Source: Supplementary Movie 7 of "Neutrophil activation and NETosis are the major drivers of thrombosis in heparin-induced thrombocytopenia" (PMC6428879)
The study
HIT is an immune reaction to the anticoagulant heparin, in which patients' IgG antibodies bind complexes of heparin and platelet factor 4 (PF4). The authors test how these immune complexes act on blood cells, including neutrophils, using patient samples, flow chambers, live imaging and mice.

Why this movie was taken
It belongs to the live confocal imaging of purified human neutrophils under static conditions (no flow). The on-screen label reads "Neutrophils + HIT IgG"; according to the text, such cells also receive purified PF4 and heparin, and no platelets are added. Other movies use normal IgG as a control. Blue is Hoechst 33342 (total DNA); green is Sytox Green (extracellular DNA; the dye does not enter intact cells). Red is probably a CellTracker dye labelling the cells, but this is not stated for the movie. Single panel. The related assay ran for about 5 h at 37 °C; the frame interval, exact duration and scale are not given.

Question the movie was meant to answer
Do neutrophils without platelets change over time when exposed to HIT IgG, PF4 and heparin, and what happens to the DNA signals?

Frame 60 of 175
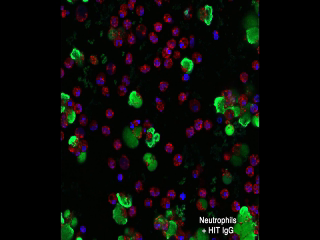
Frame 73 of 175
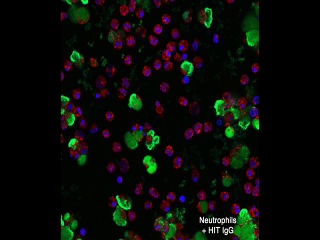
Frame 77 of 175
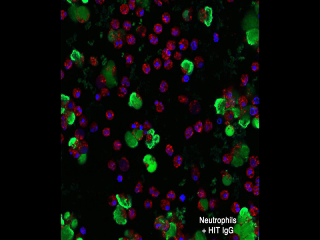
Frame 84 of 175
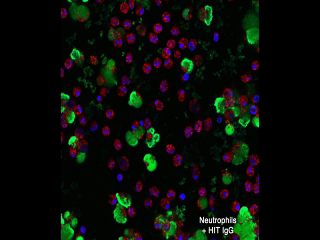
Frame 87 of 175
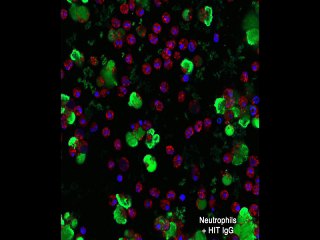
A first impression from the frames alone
DNA ejected to one side stains before the DNA left inside the same cell. Seen: a smooth-edged Sytox lobe or patch appears beside the cell first, and a pocket among the cytoplasmic remnants fills only later, in several independent cells. At frame 59 the left-of-centre lobe is already larger than its parent cell while the pocket is nearly dark; by frame 60 the pocket is stained. If the membrane had simply become permeable all over, inside and outside DNA should stain together. Inference: the chromatin herniates through a local opening as a cohesive gel, and the remaining pocket stays partly shielded from dye for some time.

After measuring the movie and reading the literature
Spilled neutrophil DNA sometimes stains before retained DNA
In 4 of 13 bursting neutrophils that could be classified, DNA bulging out on one side took up the outside dye at least one recorded time step before the cell remnant did; 6 stained in both parts at once, 2 stained inside first and 1 was borderline.

What could not be tested comes first: without a membrane marker, a z-stack, two tracer sizes or faster imaging, neither a local opening nor a shielded pocket is shown. What can be checked is the order in which parts of a bursting neutrophil turn green, since Sytox Green stains DNA only once a barrier has gone.

The order claimed by the first reader is seen in 4 of 13 classified bursts. Six stain in both parts in the same image, one is borderline, and two are green inside before they extrude. Of the three places named, two hold; the upper-left cell that bursts inside the stated window stains everywhere at once. The file contains 51 distinct images, each repeated, so one step is roughly six minutes (inferred).

In the clearest cells, left of centre, the lobe reached 59 while the pocket was at 7, and one image later both were near 70. At top left the lobe was at 27 while the pocket stayed at 2 and still carried Hoechst. In the left cluster a faint patch appeared as pocket Hoechst fell from 32 to 12 with Sytox at 1; Sytox then climbed over five images. A lower-left cell behaves likewise on a small mask. With a larger mask the left-of-centre lag is weaker (18 against 41).

The other HIT movie gives about 5 convincing cases among 16 candidates viewed, against 74 same-image onsets. Control movies hardly burst, so specificity to HIT antibodies cannot be judged.

The mechanism is inferred. In three of the four lag cells the pocket loses more than half its Hoechst as the lobe appears, so part of the chromatin probably leaves at once. Hoechst-positive, Sytox-negative remnant DNA is seen clearly in two cells. That fits a partly enclosed remnant, but slow dye supply remains open, and re-expansion into an emptied pocket fits the left-of-centre cell as well. A leaky cell argues against dye quenching, yet a swollen cell also loses blue slowly without bursting. The gel claim is untested.

The figures opened for this experiment (Figs 4 and 5, Supplementary Figs 5-7) and the passages read do not report the order. One-sided rupture driven by chromatin swelling is known (PMC6138659). Only the delayed staining of the remnant is left as possibly new, and the most relevant other paper could not be opened. I rate it a new case of a known kind, of modest interest.

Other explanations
1. Chromatin leaves, then flows back or swells into the emptied pocket. For: Hoechst falls before Sytox rises in 3 of 4 lag cells (A, D, J). Against: residual Hoechst in B and D. About 20%; equal to or better than shielding for A.

2. Slow dye supply through dense chromatin from one open side, with no membrane barrier (0.3 uM Sytox is the flow-assay value; the static value was not found). For: D's gradual climb. Against: A's lobe falls sharply at the red rim (68>37>20). About 25% as the cause of the delay; compatible with one-sided rupture and not separable here.

3. Focus: the pocket came into plane later. Against: red remnant in plane, D's red steady (37-41). No z-data. About 10%.

4. The lobe or patch belongs to a neighbour or to debris. For: D's patch is faint and looks like the green flecks elsewhere; several Movie 9 candidates are neighbours. Against: pocket Hoechst falls in the same image in A, D, J. About 10% for A and J, 25% for B and D.

5. Hoechst quenched by Sytox. Against: a leaky cell (x226 y173) kept B about 12 while G rose 3>29, though some of that blue may be green-to-blue crosstalk; D's blue fell at G1. About 7%.

6. Channels scanned one after another during a fast burst. Unlikely in 4 of 13 at this interval and cannot explain D. Under 5%.

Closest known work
Nearest opened: PMC6138659 (Neubert et al. 2018). Same: human neutrophils round up, chromatin fills the cell, and the membrane ruptures, often at one point on one side, releasing the NET, driven by chromatin swelling. Differs: PMA, LPS or ionophore, not HIT IgG; the passages read do not compare dye access in ejected and retained DNA. Left as new: only the delayed staining of the remnant, in 4 of 13 bursts here.

Not opened: PMC7132277 (Thiam et al. 2020; not in the open collection), known here only by its title as cited in PMC7502743 (listing seen, not opened). From memory it follows membrane permeability with tracers before DNA release; this is an unchecked lead and could remove the novelty.

PMC10418979: abstract only; staged live imaging of NETosis with nuclear swelling and ejection.

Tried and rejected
Automatic pocket/lobe masks: contaminated by bright neighbours for D and E, and weaken the lag in A (18 against 41), so hand ROIs and pictures carry those cells. Automated lag search: finds A, D, J and part of C plus an unreviewed edge cluster (x254 y28, f11); misses B, whose blue drop is below threshold; also lists the visible A, C and B regions as partly simultaneous; over-calls in crowded Movie 9, so 23:74 is not a rate. Artefacts: drift and duplicates checked; 0 saturated pixels in the hand ROIs; whole-field green jumps briefly near f87-90 and f104-107, not at f59, f69 or f158; display scaling changes between the first images, so the two f11 bursts are less secure. Quenching: one leaky cell argues against it, but the swollen cell x71 y108 loses blue without rupture. Literature: 6 searches; no title or abstract returned describes the staining order.

